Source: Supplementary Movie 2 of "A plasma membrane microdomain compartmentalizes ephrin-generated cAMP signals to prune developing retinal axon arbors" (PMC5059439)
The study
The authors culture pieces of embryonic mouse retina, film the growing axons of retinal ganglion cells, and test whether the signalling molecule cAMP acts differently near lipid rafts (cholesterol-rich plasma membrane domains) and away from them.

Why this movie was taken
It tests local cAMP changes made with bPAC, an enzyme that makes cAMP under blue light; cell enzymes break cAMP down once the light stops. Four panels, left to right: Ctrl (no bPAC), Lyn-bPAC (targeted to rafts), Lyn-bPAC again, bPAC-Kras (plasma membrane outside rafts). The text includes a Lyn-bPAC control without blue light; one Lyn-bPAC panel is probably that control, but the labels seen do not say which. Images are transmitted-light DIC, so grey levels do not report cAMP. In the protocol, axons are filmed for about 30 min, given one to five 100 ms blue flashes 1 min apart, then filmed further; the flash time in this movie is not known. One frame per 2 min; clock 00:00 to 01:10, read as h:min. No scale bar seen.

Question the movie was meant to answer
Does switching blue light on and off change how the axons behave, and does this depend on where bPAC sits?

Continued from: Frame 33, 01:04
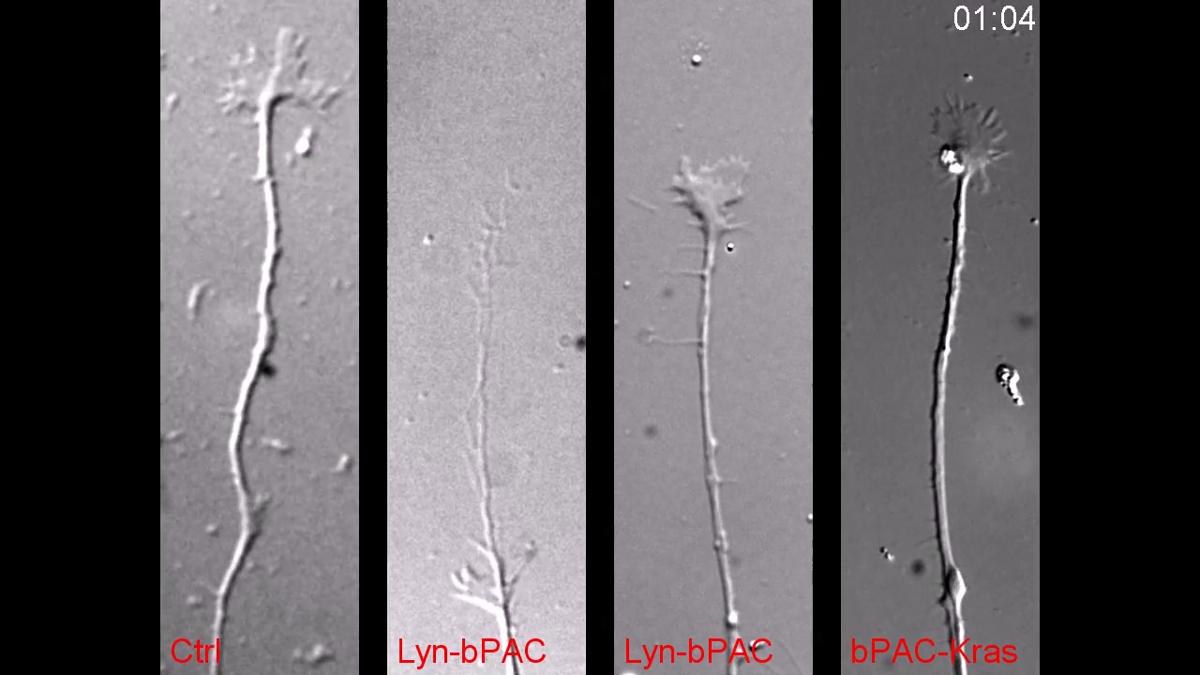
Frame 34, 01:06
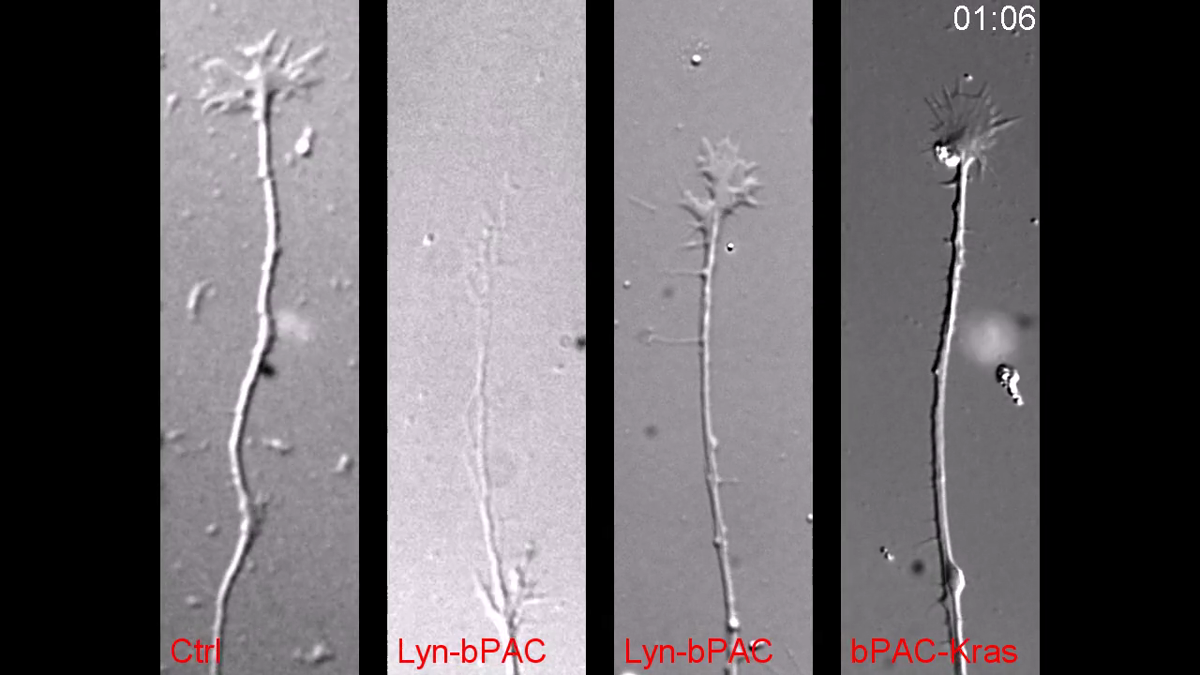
The first Lyn-bPAC axon is still retracting, about 28 minutes after the light label disappeared, and its retreating end keeps moving its protrusive site from flank to flank. The stout sideways arm seen at 01:04 is lost, leaving narrower forward-pointing processes on that side, while the thin process opposite expands into a forked tuft. Actin assembly has probably switched patches again, with no patch gaining enough adhesion or microtubule support to become a growth cone. The thick core loses a little more length, and the anchored distal strand fades further as its tip holds position, consistent with continued drainage.

The unlit Lyn-bPAC axon ends its pause: front and neck advance together as the compact fan opens into spiky lobes. The bPAC-Kras axon likewise gains at both, with filopodia radiating from its veil. The bPAC-free control fills in around its forward lobe to form a fingered fan, with no gain at its front. Sustained shaft loss remains confined to the lit raft-targeted axon.

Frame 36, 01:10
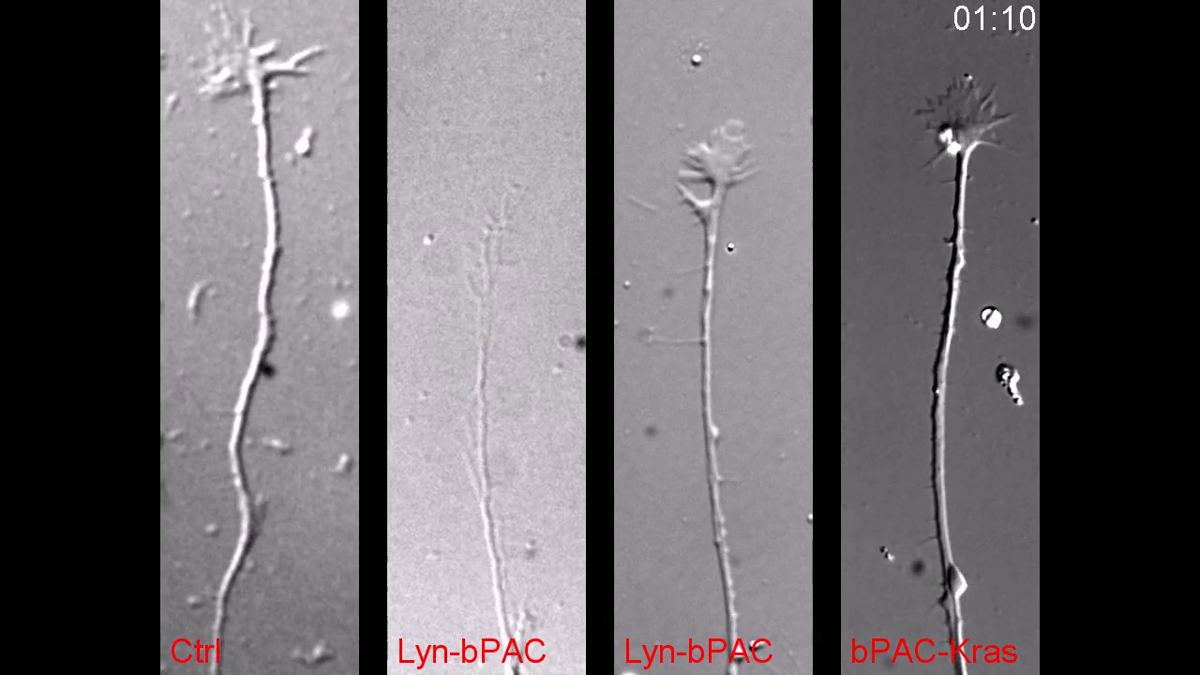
The first Lyn-bPAC axon is still retracting at the end of the movie, about 32 minutes after the light label disappeared, with no new growth cone. Its thick core withdraws nearly out of the field, losing the processes on one flank by 01:08 and keeping only a shrinking tuft on the other by 01:10. The patches that kept switching sides therefore never stabilised. The faint distal strand holds nearly its full reach, so adhesion still anchors the tip membrane behind the retreating core.

The bPAC-free control spreads to both flanks, then advances with a thin veil and a stout forked arm. The unlit Lyn-bPAC axon pushes out a thin veil and leaves a side arm behind its advancing neck. The bPAC-Kras neck gains slightly with little frontal advance.

Together these axons support retraction requiring both light and raft-targeted bPAC, outlasting the presumed cAMP pulse. With one axon each and no cAMP readout, equal cAMP production by the two bPAC forms remains unproven.

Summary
Retinal axons grow by repeated actin protrusion and adhesion at the growth cone, probably followed by microtubules filling the rear and building shaft. From 00:00 to 00:26 all four axons behaved this way, cycling between veil and filopodia, veering and pausing, with net extension. The light labels appeared at 00:28 on the control, first Lyn-bPAC and bPAC-Kras axons; the control's last showed at 00:32 and the two bPAC axons' at 00:36. The second Lyn-bPAC axon stayed unlabelled and serves as the unlit control.

By 00:36 the lit Lyn-bPAC cone had stopped advancing and narrowed to a small brush. From 00:40 to 00:50 it made filopodia and shaft spikes but no broad veil. From about 00:48 the thick core withdrew from the tip in every interval, fastest between 00:52 and 00:56, leaving a thin, attached strand. By 01:10 the core had nearly left the field. The bPAC-free, unlit Lyn-bPAC and bPAC-Kras axons kept extending. Between 00:28 and 00:46 the bPAC-Kras front slowed to under half its earlier speed, then recovered, but the unlit Lyn-bPAC front slowed and recovered too. A cAMP change at rafts, either the rise or a fall after the light, probably triggered the retraction.

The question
Partly answered. Illumination was followed by collapse and retraction only in the axon with raft-targeted bPAC. Compare 00:18, when all four cones are spread, with 00:40, when the lit Lyn-bPAC cone is narrowed, and 00:54 and 01:10, when its core is withdrawing. The unlit Lyn-bPAC axon argues against the construct alone, and bPAC-Kras against any membrane cAMP source being sufficient. The bPAC-free axon argues against light alone, less strongly because its label was shorter. Switching the light off did not restore growth within about 32 minutes. Later work with the same constructs found that raft-targeted bPAC causes collapse and retraction, that controls ignore the light, and that bPAC-Kras can cause collapse without retraction [PMC10300027]; the bPAC-Kras cone here did not collapse. The movie shows one axon per condition and no cAMP signal, so equal cAMP production, true raft confinement and reproducibility remain untested here.

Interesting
First, the lit Lyn-bPAC cone lost its veil by about 00:36, but sustained core withdrawal began only around 00:48 to 00:50, some 20 minutes after the first light. cAMP falls below rest after such pulses [PMC10300027], so the fall rather than the rise may drive a slower programme. I am confident of the order, less so of the cause. Image cAMP and microtubules together while varying pulse number, block cAMP breakdown after the light, and separately inhibit ROCK or myosin II.

Second, the tip filopodia barely moved while the thick core withdrew (00:50 to 01:10). Adhesions may survive at the tip while cytoplasm drains backward. Axons retracting after ephrin-A5 in the paper's first movie leave similar thin strands, so this may be a shared way of retracting. The separation is clear; drainage is moderately likely. Label membrane, tubulin and paxillin, and test whether weakening adhesion makes the tip retract too.

Third, the retreating end made forked tufts that switched flanks (01:00 to 01:06) without forming a growth cone. Actin assembly may persist while microtubule capture or adhesion fails. The switching is visible, but the explanation is a guess. Image F-actin with EB3, and test whether local microtubule stabilisation rescues one tuft.

